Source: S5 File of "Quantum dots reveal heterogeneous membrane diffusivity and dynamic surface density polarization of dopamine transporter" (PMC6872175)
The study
The authors label dopamine transporter (DAT) molecules on the surface of live cultured cells with quantum dots (Qdots), follow their movement in the plasma membrane, and ask how it relates to membrane features, lipids, cytoskeleton and transporter conformation.

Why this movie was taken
It is a longer, slower recording to complement 1-minute recordings at 10 Hz. Live N2A cells with long neuritic outgrowths express wildtype DAT and free GFP (not fused to DAT), which outlines the cells. DAT is tagged through a biotinylated cocaine-analog ligand and streptavidin Qdots emitting at 605 nm. Grey is presumably GFP and yellow presumably Qdots; colours are not stated. The grey image may be a still. Some isolated Qdots are stuck to the coverslip and serve as a reference. Single panel, spinning disk confocal, stated rate 0.1 Hz (10 s per frame). Total duration is unsure: caption 15 min, text 30 min, file 200 frames. No printed clock. Scale bar 10 µm.

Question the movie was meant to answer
Over many minutes, where are Qdot-tagged transporters found relative to the GFP-outlined neurites, and how do their positions change?

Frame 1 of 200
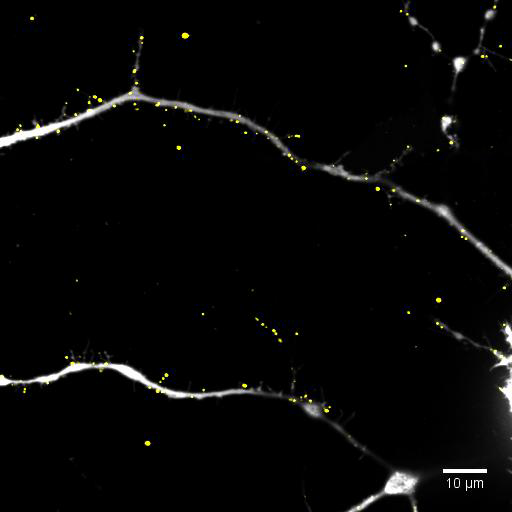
These N2A cells, a neuroblastoma line, have extended long neurites studded with fine, filopodia-like side protrusions. Free GFP fills their cytoplasm, so thick shafts and swellings are bright while thin protrusions, holding little volume, are faint. In dopamine neurons, DAT uses the sodium gradient to take released dopamine back into the cell, so where it sits in the plasma membrane shapes where uptake occurs. Here a biotinylated cocaine analog binds DAT from outside and carries a streptavidin Qdot, so each spot reports surface transporter, probably one or a few molecules. Known influences on DAT mobility include lipids, cytoskeleton and conformation; this recording asks whether individual transporters wander, stay confined or travel over minutes.

At the start, tagged DAT is sparse and punctate. Many Qdots lie along the neurite margins and on thin protrusions, including the side branch rising from the bend of the upper neurite, rather than evenly over the shafts. Optical sectioning could exaggerate this edge bias, and so could the saturated GFP of the thickest shafts, which can hide Qdots lying over them. A row of Qdots between the two main neurites has almost no GFP beneath it, and probably marks a process too thin to show. Isolated Qdots far from any neurite are probably stuck to the coverslip. One frame cannot reveal mobility.

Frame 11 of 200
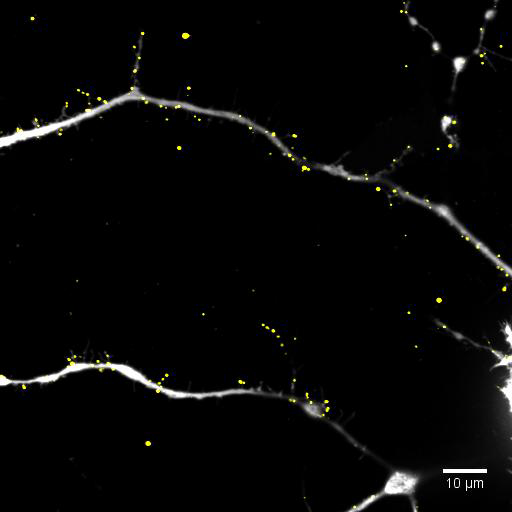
Surface DAT is redistributing along the neurite membrane, but not uniformly. Over roughly 100 s at the stated rate, the Qdots along the upper neurite on both sides of its bend change arrangement from frame to frame, while the isolated Qdots on bare coverslip hold their places, so stage drift cannot explain it. The changes look irregular, with no common direction, which fits lateral diffusion in the plasma membrane better than directed transport. At 10 s spacing, with Qdot blinking, neighbours cannot be told apart reliably.

Other tagged transporters barely move: those on the side protrusion farther along the upper neurite, including one near its tip, keep almost the same positions, suggesting local confinement or Qdots held to the substrate.

The row between the neurites rearranges along its own line, with Qdots now bridging toward a protrusion of the lower neurite. This strengthens the case for a thin, GFP-poor process there. The GFP outline is unchanged, so, if it is a still, movement of the protrusions themselves could also contribute.

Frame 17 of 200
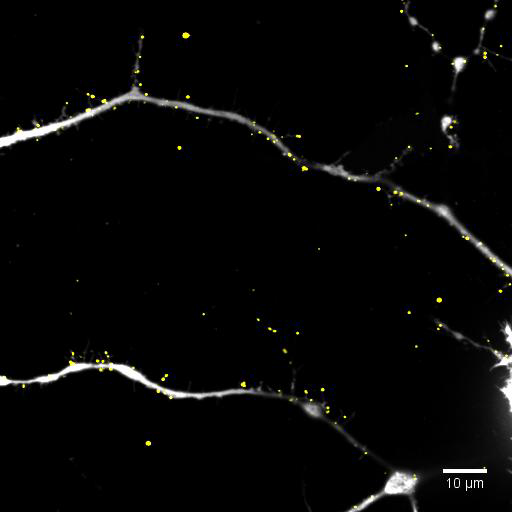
Tagged DAT keeps exploring the membrane over this roughly minute-long interval (at the stated rate) but stays on the cell's narrow processes. The row between the neurites bunches, spreads and bunches again along one curved path, with no sustained drift toward either end. This fits back-and-forth diffusion along a thin, nearly tubular membrane, which would confine transporters laterally without any specific anchor. Qdots on the side branch at the upper neurite's bend also regroup within it.

Beyond the lower neurite's swelling, a Qdot appears beside the thin shaft leading to the cell body midway through the interval, about 5 µm from the cluster at the swelling, and another joins nearer the swelling by the end. Some may have spread from that cluster, but gaps between frames hide any route. The Qdot farther along the same shaft is not an arrival: one was already at that place during the previous interval, and it goes dark and returns there, as blinking would make it do. One isolated, stationary Qdot likewise disappears and returns.

On the farther side protrusion of the upper neurite, only the Qdot near the tip clearly holds its place; the others change, so the earlier suggestion of confinement there was too broad.

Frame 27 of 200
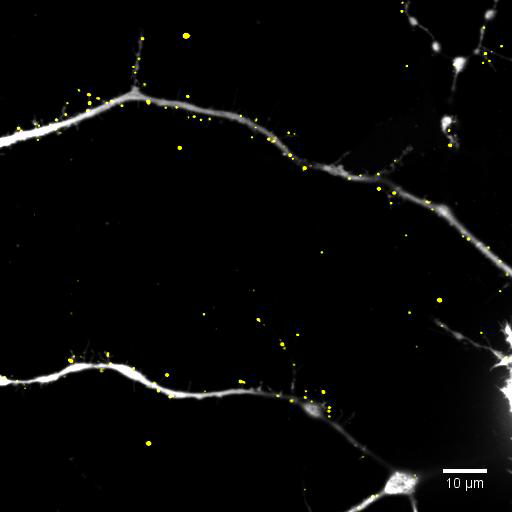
Tagged DAT is still being reshuffled along the processes, with no net migration. Between the neurites, Qdots briefly string out to meet the GFP-filled protrusion of the lower neurite, then gather again into a few bunches; this strengthens the case for one continuous thin process on which transporters diffuse both ways. Beside this row, a single Qdot moves back and forth over almost 3 µm along a short straight line of its own that points at the same protrusion, so a second thin arm probably joins there. The shaft leading to the cell body gains no lasting Qdots, so the possible spread there has not continued.

Alongside this mobile pool, several bright Qdots bordering the upper neurite, before and after its irregular thickening, barely shift. They could be tethered or confined transporter clusters, or Qdots stuck to the coverslip.

Two earlier readings need changing: the Qdot near the tip of the farther side protrusion dims and is gone at the end, through blinking, defocus or departure, and one isolated Qdot midway between the neurites ranges over nearly 3 µm while its neighbours stay fixed. That Qdot is probably loosely tethered, or on an unseen process.

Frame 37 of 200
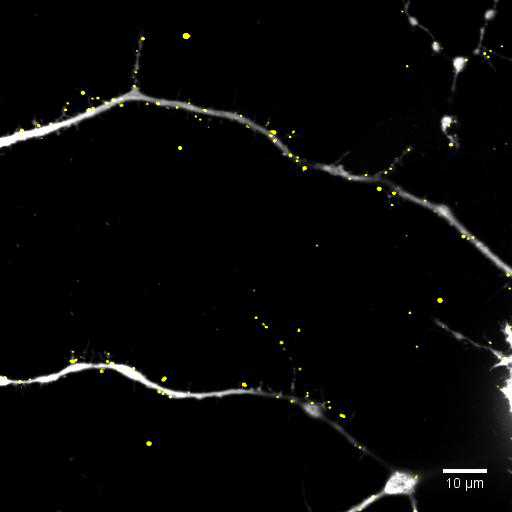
Tagged DAT has regrouped around the lower neurite's swelling. The chain of Qdots on its cell-body side thins over the last six frames, while a bright Qdot lies stepwise farther out, about 1.5 µm per step, and by the end a bright pair sits about 3.5 µm from the cluster, beside the shaft near fine protrusions. One intervening frame does not show it, so identity is probable rather than proven. Transporters probably diffused there along membrane too thin to show GFP, though such a protrusion could have swung and carried them. A single Qdot on the shaft toward the cell body still shows no steady advance.

On the process between the neurites, the two main clumps separate into a spaced string within the same narrow path. This argues that much of the bunching is chance encounter rather than stable clustering.

A Qdot is again visible near the tip of the upper neurite's farther protrusion, so the earlier loss need not have been permanent; blinking, refocusing or a new arrival would each fit. The isolated Qdot still ranges over nearly 3 µm, which makes a loose tether or unseen mobile process likelier than firm sticking.

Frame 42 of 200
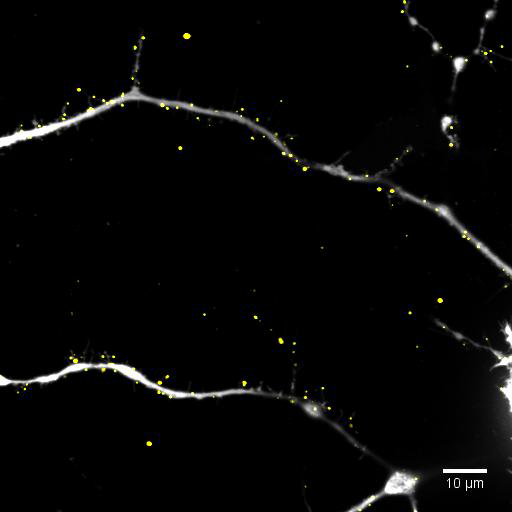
Tagged DAT shows both transient bunching and brief retention. The bright cluster on the upper neurite's descending stretch breaks up within one frame, and its Qdots are later scattered along the shaft and just beside it. The pair beyond the lower neurite's swelling likewise resolves into two separate Qdots, which roam over about 3–4 µm, one of them reaching the edge of the shaft. Both fit independent transporters that diffuse and meet by chance.

Beside the row between the neurites, the single Qdot on its own short line moves about 3 µm toward the lower neurite's protrusion within a few frames. Because it keeps to that line, it probably slides along a second thin arm that shares this junction.

On the main curved path, a bright clump re-forms by the third interval frame and persists at nearly the same place. That weakens my chance-encounter reading: a widening, bend or local trap may hold transporters there for a while.

Bordering the upper neurite, two bright Qdots stay fixed, but a third shifts and briefly looks double, so it is not simply stuck. The farther protrusion loses its tip Qdot while others remain nearer its base. The isolated Qdot remains within about 2 µm, fitting a tether.

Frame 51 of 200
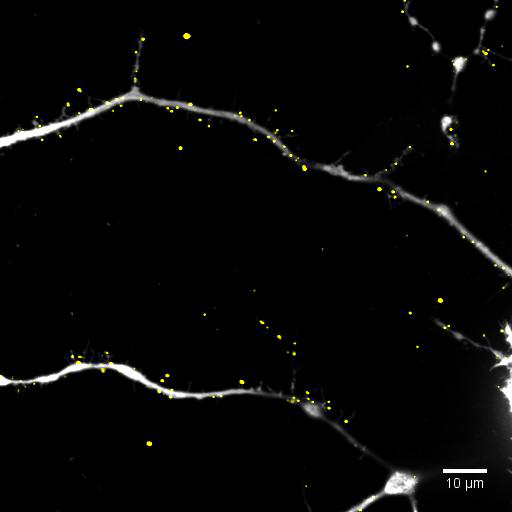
Tagged DAT has refilled the upper neurite's farther protrusion, whose tip Qdot is visible again, so that loss was temporary. Several Qdots appear there within one or two frames, line up from base to tip around the seventh or eighth step, then thin out again. This fits transporters diffusing freely between shaft and protrusion, though blinking and focus surely contribute to so quick a change.

On the process between the neurites, the bright clump loosens into a string, gathers again near the same place, then disperses into a few spaced Qdots. If a trap exists it is weak and leaky. On the second arm, one or two Qdots now lie close to the lower neurite's protrusion, so both lines of Qdots converge at the same GFP-poor junction.

Near the shaft beneath that protrusion, Qdots have gathered at its base, possibly by exchange with it, but no track shows this. Close to the upper neurite, two bright Qdots remain in place while their neighbour again resolves into two, probably separate transporters meeting and parting.

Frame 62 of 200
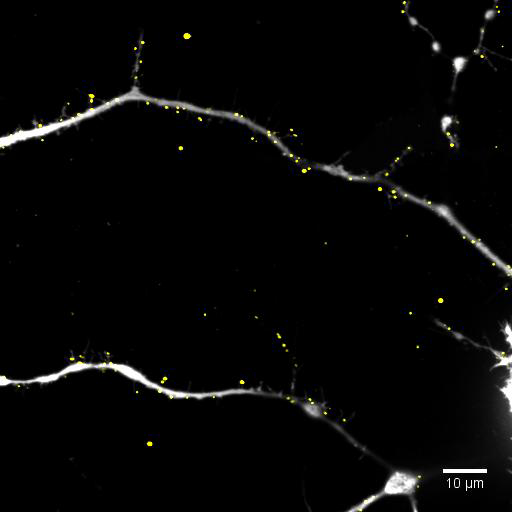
Tagged DAT stays mobile but is gathering briefly on fine protrusions. Before the upper neurite's bend, one bright Qdot a few micrometres off the shaft holds its place for most of the interval, while others shift between it and the shaft. In the last four frames the outermost position moves in, out and in again along the faint filopodium, and a bright clump ends about 3 µm closer to the shaft. The outlying transporter probably diffused along this thin membrane to join the others, although a swinging protrusion could have carried it. A long pause followed by such movement is compatible with a temporary hold being released.

On the descending stretch, Qdots crowd the shaft and side protrusions midway, then thin out. Between the neurites, the string seems to shorten because the far-end Qdots dim within one frame rather than move, so blinking or focus is the likelier cause; those left lie mid-path, again without steady drift.

One Qdot sits on the cell body's margin throughout and a second appears beside it in the last frames, but no track shows either arriving along the shaft. Of the two bright Qdots by the upper neurite, the one after the irregular thickening stays put with the coverslip references. The one before it shifts by about 0.6 µm over several frames, so it is confined rather than stuck.

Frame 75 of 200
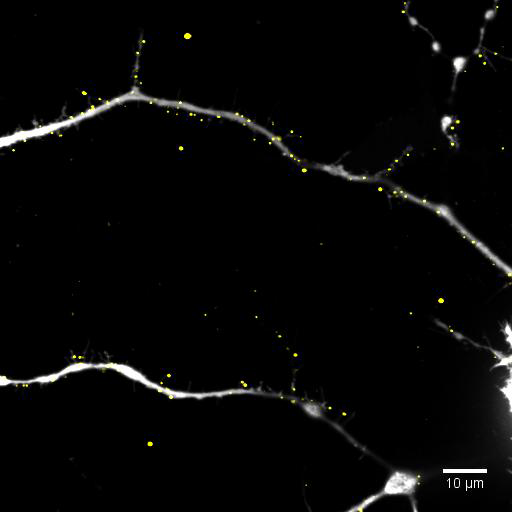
Tagged DAT shuttles reversibly along filopodia instead of staying where it gathers. Before the upper neurite's bend, the clump I last described strings out along the faint filopodium, draws in nearer the shaft, and strings out again; by the end a bright Qdot is back at the outer position about 2 µm away. This repeated exchange weakens my idea of a hold being released: one-dimensional diffusion on a thin process, or swinging of the process, explains it better.

On the descending stretch, Qdots gather where a fine side protrusion meets the shaft and stay bunched over the last frames, perhaps slowed or funnelled by the junction.

Between the neurites, dim Qdots reach the lower neurite's protrusion early, while the leading bright spot advances about 3 µm over some ten frames and ends just beyond the protrusion's GFP-filled tip. Transporters probably pass through this junction, though blinking hides the crossing itself.

Beyond the swelling, the bright Qdot that had been roaming beside the shaft stops at one place about halfway through and then holds it to the end of the interval, so a mobile transporter, or one on a mobile protrusion, has become immobilised. The two bright Qdots by the upper neurite and the coverslip references also hold still.

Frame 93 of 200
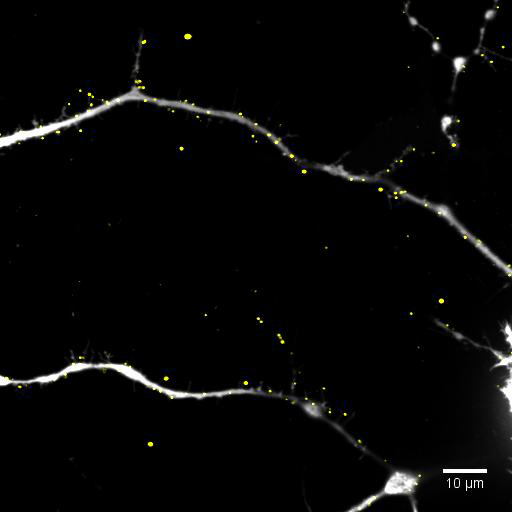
Tagged DAT is redistributing within individual fine processes, with entry and exit at their junctions possible but untracked. On the side branch at the upper neurite's bend, Qdots first spread from base to tip, then leave the middle over the first few sampled steps and bunch within about 3 µm of the base, while one remains near the tip. This fits chance accumulation by diffusion, perhaps helped where the thin branch widens into the shaft.

Before the bend, the filopodial Qdots draw into an elongated clump and string out again. The bunch on the descending stretch persists for several sampled steps, then breaks into spaced Qdots, so any slowing at that junction is temporary.

Between the neurites, bright Qdots near the lower protrusion's tip give way to ones progressively farther back, about 4 µm by the end. This suggests return along the process rather than the passage I proposed, though blinking leaves identities uncertain.

Two Qdots now lie on the shaft toward the cell body, by an unseen route. The stationary references hold still.

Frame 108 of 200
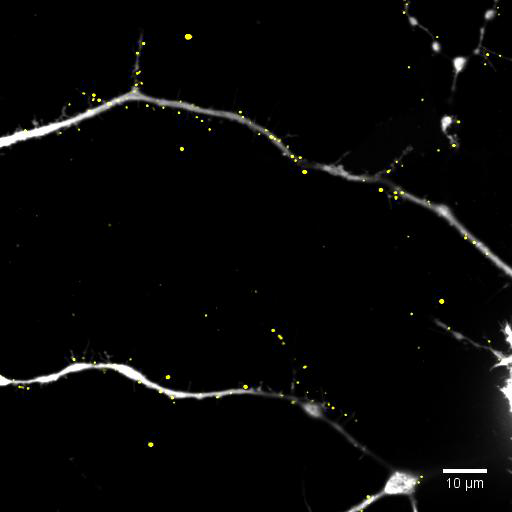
Tagged DAT loosens at the base of the side branch and then gathers there again. The Qdots crowded within about 3 µm of the base lie mostly 3.5–5 µm out for several frames, then several are back within about 2–3 µm, while the middle of the branch stays nearly empty and one or two more Qdots lie toward the tip. Such a return fits a preferred or wider stretch of membrane near the base, though chance diffusion in so small a group could also produce it.

Just past the bend, three Qdots first line up parallel to the shaft, about 2–3 µm off it, then form a slanting line whose outer end is almost 4 µm away. Because they keep their order and similar spacing, they probably ride a filopodium too thin to show GFP, which may have swung, though independent diffusion along it is possible.

Between the neurites, the far end of the string draws in by about 4 µm, while one Qdot stays near the lower protrusion's tip for most of the interval, perhaps briefly trapped. The shaft toward the cell body empties again, giving no sign of sustained transport, while the coverslip references stay put.

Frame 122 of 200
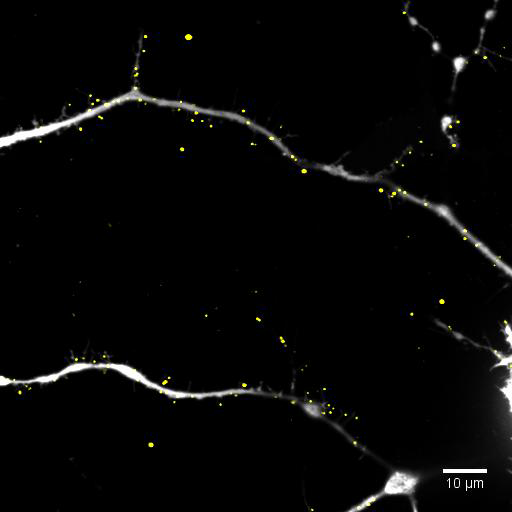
Tagged DAT is still being reshuffled, but some transporters now hold their places while their neighbours move. On the descending stretch, the crowd of Qdots near the side-protrusion junction thins almost at once, leaving a bright one there for the rest of the interval, perhaps held briefly by the junction. On the opposite side, one or two Qdots appear about 3 µm off the shaft and linger, probably on a process too thin to show GFP.

Past the bend, the innermost Qdot of the slanting line leaves almost at once, but the outer position, nearly 4 µm off the shaft, stays occupied within about 1 µm in most frames and the middle one often is too. Qdots therefore come and go independently along a line that itself persists. The side branch bunches and spreads again.

Between the neurites, the string extends about 4 µm back from the lower neurite, while the Qdot near the protrusion's tip holds its place until it dims in the last frame, which looks like blinking. The wandering isolated Qdot is dark in more than half the frames and is otherwise always a single spot, so it is probably one blinking Qdot, tethered or on an unseen process. The coverslip references stay fixed.

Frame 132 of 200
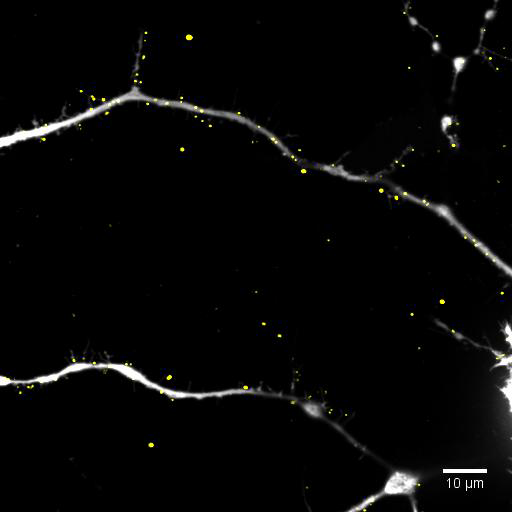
Tagged DAT keeps reshuffling along the same narrow processes. Just past the upper neurite's bend, Qdots repeatedly occupy nearly the same slanting line off the shaft, about 4 µm long, with the outermost wobbling by about 1 µm. This continued occupation favours a persistent thin filopodium on which transporters slow or keep returning.

Before the bend, the outermost Qdot lies about 2–3 µm farther out within the first few sampled steps, then lingers there while those nearer the shaft rearrange. It probably diffused outward and paused on the filopodium.

Between the neurites, the Qdots string out toward the lower neurite's protrusion midway, then only two remain visible, closer together than the two starting clumps. The reversal again fits diffusion, but the lost Qdots may have blinked or left focus, as isolated Qdots also come and go. Beside the lower neurite's swelling the crowd thins and the shaft toward the cell body empties, with no visible route between them.

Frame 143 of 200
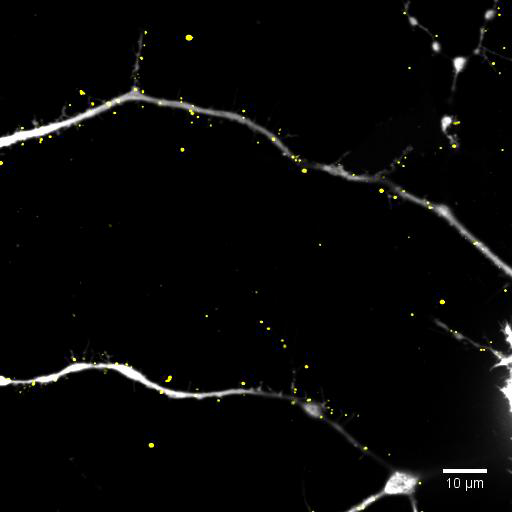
Tagged DAT repopulates the process between the neurites. The Qdots I noted as lost are replaced early in the interval, with one again near the lower neurite's protrusion tip. The row then stretches and regroups, and ends as spaced Qdots along one curved path of about 14 µm. So rapid a refilling suggests that blinking or focus caused much of the earlier thinning, though diffusion could contribute.

On the filopodium before the upper neurite's bend, the outermost Qdot alternates between its outer position and one about 1.5 µm closer in, and finishes at the outer end as part of a bright clump. The pause I described was therefore brief, and either diffusion along the filopodium or swinging of it would fit. Past the bend, Qdots still occupy the slanting line, then bunch where it meets the shaft, perhaps by exchange at the junction.

A Qdot appears midway along the shaft toward the cell body in the last three frames, brightening almost in place, so it probably came out of the dark or into focus there. The coverslip references stay fixed.

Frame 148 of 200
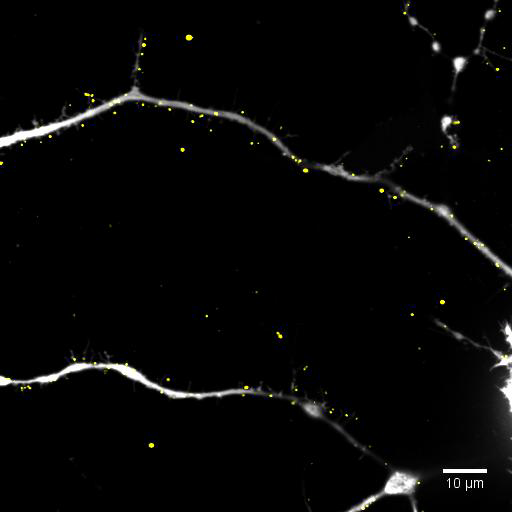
Tagged DAT on the process between the neurites contracts into one place. Over about 50 s at the stated rate, the four Qdots farther from the lower neurite, at first strung over roughly 7 µm, close up stepwise and end as a bright pair about 1 µm apart, near where clumps have formed before. They draw in from both sides, which fits diffusive encounter on a narrow membrane or a weak, leaky trap better than one-way transport. Fewer Qdots are visible at the end, so overlap or blinking contributes.

Elsewhere bunches loosen. Past the upper neurite's bend, the junction bunch disperses within one or two frames to spots along and beside the shaft, so the junction did not hold it. On the filopodium before the bend, the outer clump splits and strings back toward the shaft. The side branch loses its bright basal Qdot, leaving most signal farther out.

Off the lower neurite, a bright clump about 3 µm from the shaft splits and re-merges in place, suggesting local confinement on an unseen protrusion. The coverslip references stay fixed.

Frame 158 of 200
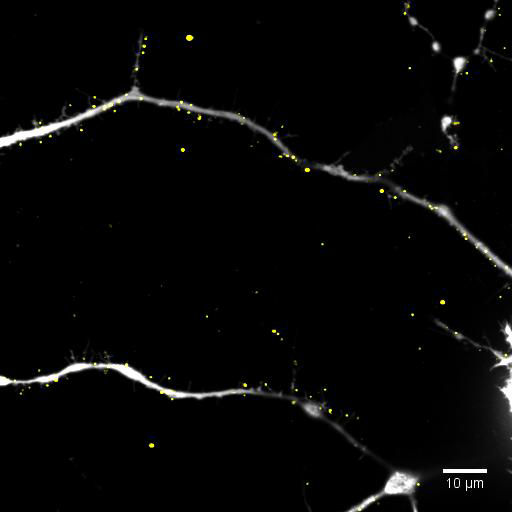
Tagged DAT is returning from thin processes toward the upper neurite's shaft. On the filopodium before the bend, an outermost Qdot stays visible for most of the interval while others string along the adjacent shaft, and by the end the visible Qdots lie closer in. Past the bend, the slanting line persists until the last sampled step, when its outer Qdot is gone and several crowd on and beside the shaft. Diffusive return would explain both, but without tracks, blinking or swinging of the processes remains possible.

Between the neurites, the bright pair loosens into two or three Qdots that spread and close repeatedly over about 1–4 µm, without re-extending toward the lower neurite. That supports a weak, leaky trap or confined stretch more than a single chance encounter.

The side branch ends almost unchanged. One Qdot appears midway along the shaft toward the cell body and soon vanishes, again giving no evidence of transport. The coverslip references hold still.

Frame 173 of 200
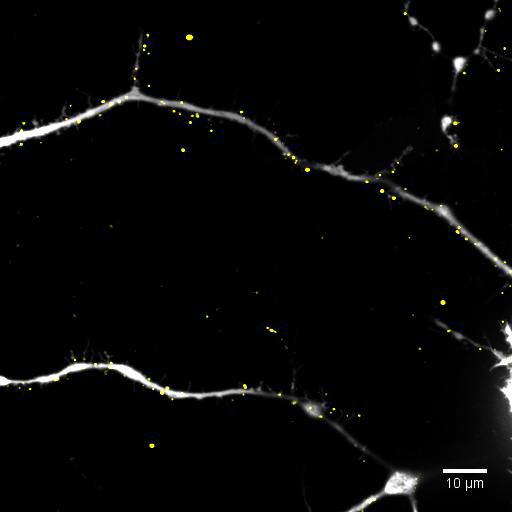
Tagged DAT spreads out from the upper neurite's shaft again, so the return I described was temporary. Past the bend, Qdots soon leave the crowd beside the shaft and one reappears about 4 µm out. They then line up off the shaft, bunch, and end spread along the same slanting line with its outer position occupied. On the filopodium before the bend, the outermost Qdot lies farther out for the first few sampled steps, then the visible Qdots end at the shaft. Such opposite outcomes on neighbouring processes fit independent, reversible diffusion better than a cell-wide pull inward. The upper neurite's farther protrusion also gains Qdots late in the interval, although blinking and focus could contribute.

Between the neurites, two to four Qdots crowd within 1–2 µm for most of the interval, stretch briefly to nearly 5 µm and tighten again in almost the same place, supporting a weakly confining stretch of membrane.

The wandering isolated Qdot, if it is the same one, moves up to about 3 µm from its earlier place over the second half of the interval, coming only partly back, which makes a short tether less likely. The coverslip references hold still.

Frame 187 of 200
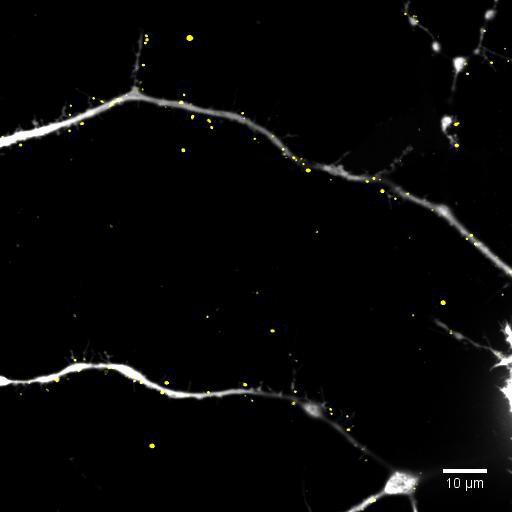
Tagged DAT keeps gathering and separating on the thin processes. Past the upper neurite's bend, the Qdots off the shaft first form a row, then draw into a bright clump about 3 µm out midway, and are again separate along nearly the same line by the end. Close by, a Qdot on the shaft and one at its opposite edge hold their places through most of the interval, so confinement and mobility coexist within a few micrometres of one neurite.

Between the neurites, Qdots loosen and tighten repeatedly, ending as one bright spot in the same weakly confining stretch, while a few dim Qdots appear toward the lower neurite's protrusion. On the shaft toward the cell body, a bright Qdot appears about 8 µm beyond the swelling midway and stays within about 1 µm to the end, so a transporter can linger here too, without advancing. The upper neurite's farther protrusion empties, leaving three Qdots near its base, and those on the side branch end mostly near its tip. Such opposite outcomes again fit independent diffusion, although blinking may hide some Qdots.

The wandering isolated Qdot still ranges over 2–3 µm, while the coverslip references stay fixed.

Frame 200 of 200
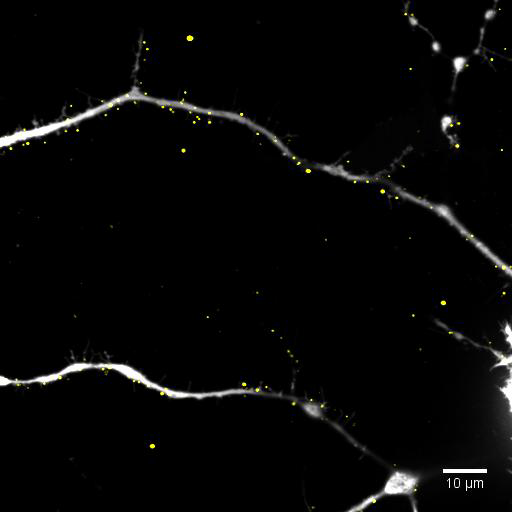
Tagged DAT leaves the spot between the neurites where it had repeatedly gathered. The single bright Qdot there alternates between one spot and a short row, and over the last few sampled steps the Qdots extend about 9 µm along the familiar curved path to the lower neurite's protrusion. This release weakens my case for a confining stretch: any trap is leaky, and one-dimensional diffusion with chance encounters may suffice, though newly visible Qdots could contribute.

Along the upper neurite before the bend, several Qdots replace the few on the lower margin, while the filopodium's outer positions empty. Past the bend, Qdots spread along and beside the shaft, and the outermost lies about 1 µm closer in. The bright Qdot lingering on the shaft toward the cell body edges about 1.5 µm back toward the swelling and vanishes about five frames before the end, while a dimmer Qdot close by, just off the shaft, is still in its place.

The wandering isolated Qdot ends about 2–3 µm away, while the two bright Qdots by the upper neurite and the coverslip references stay fixed. To the end, most tagged transporters seem mobile yet restricted to neurites and fine processes, with no sustained directional transport visible.

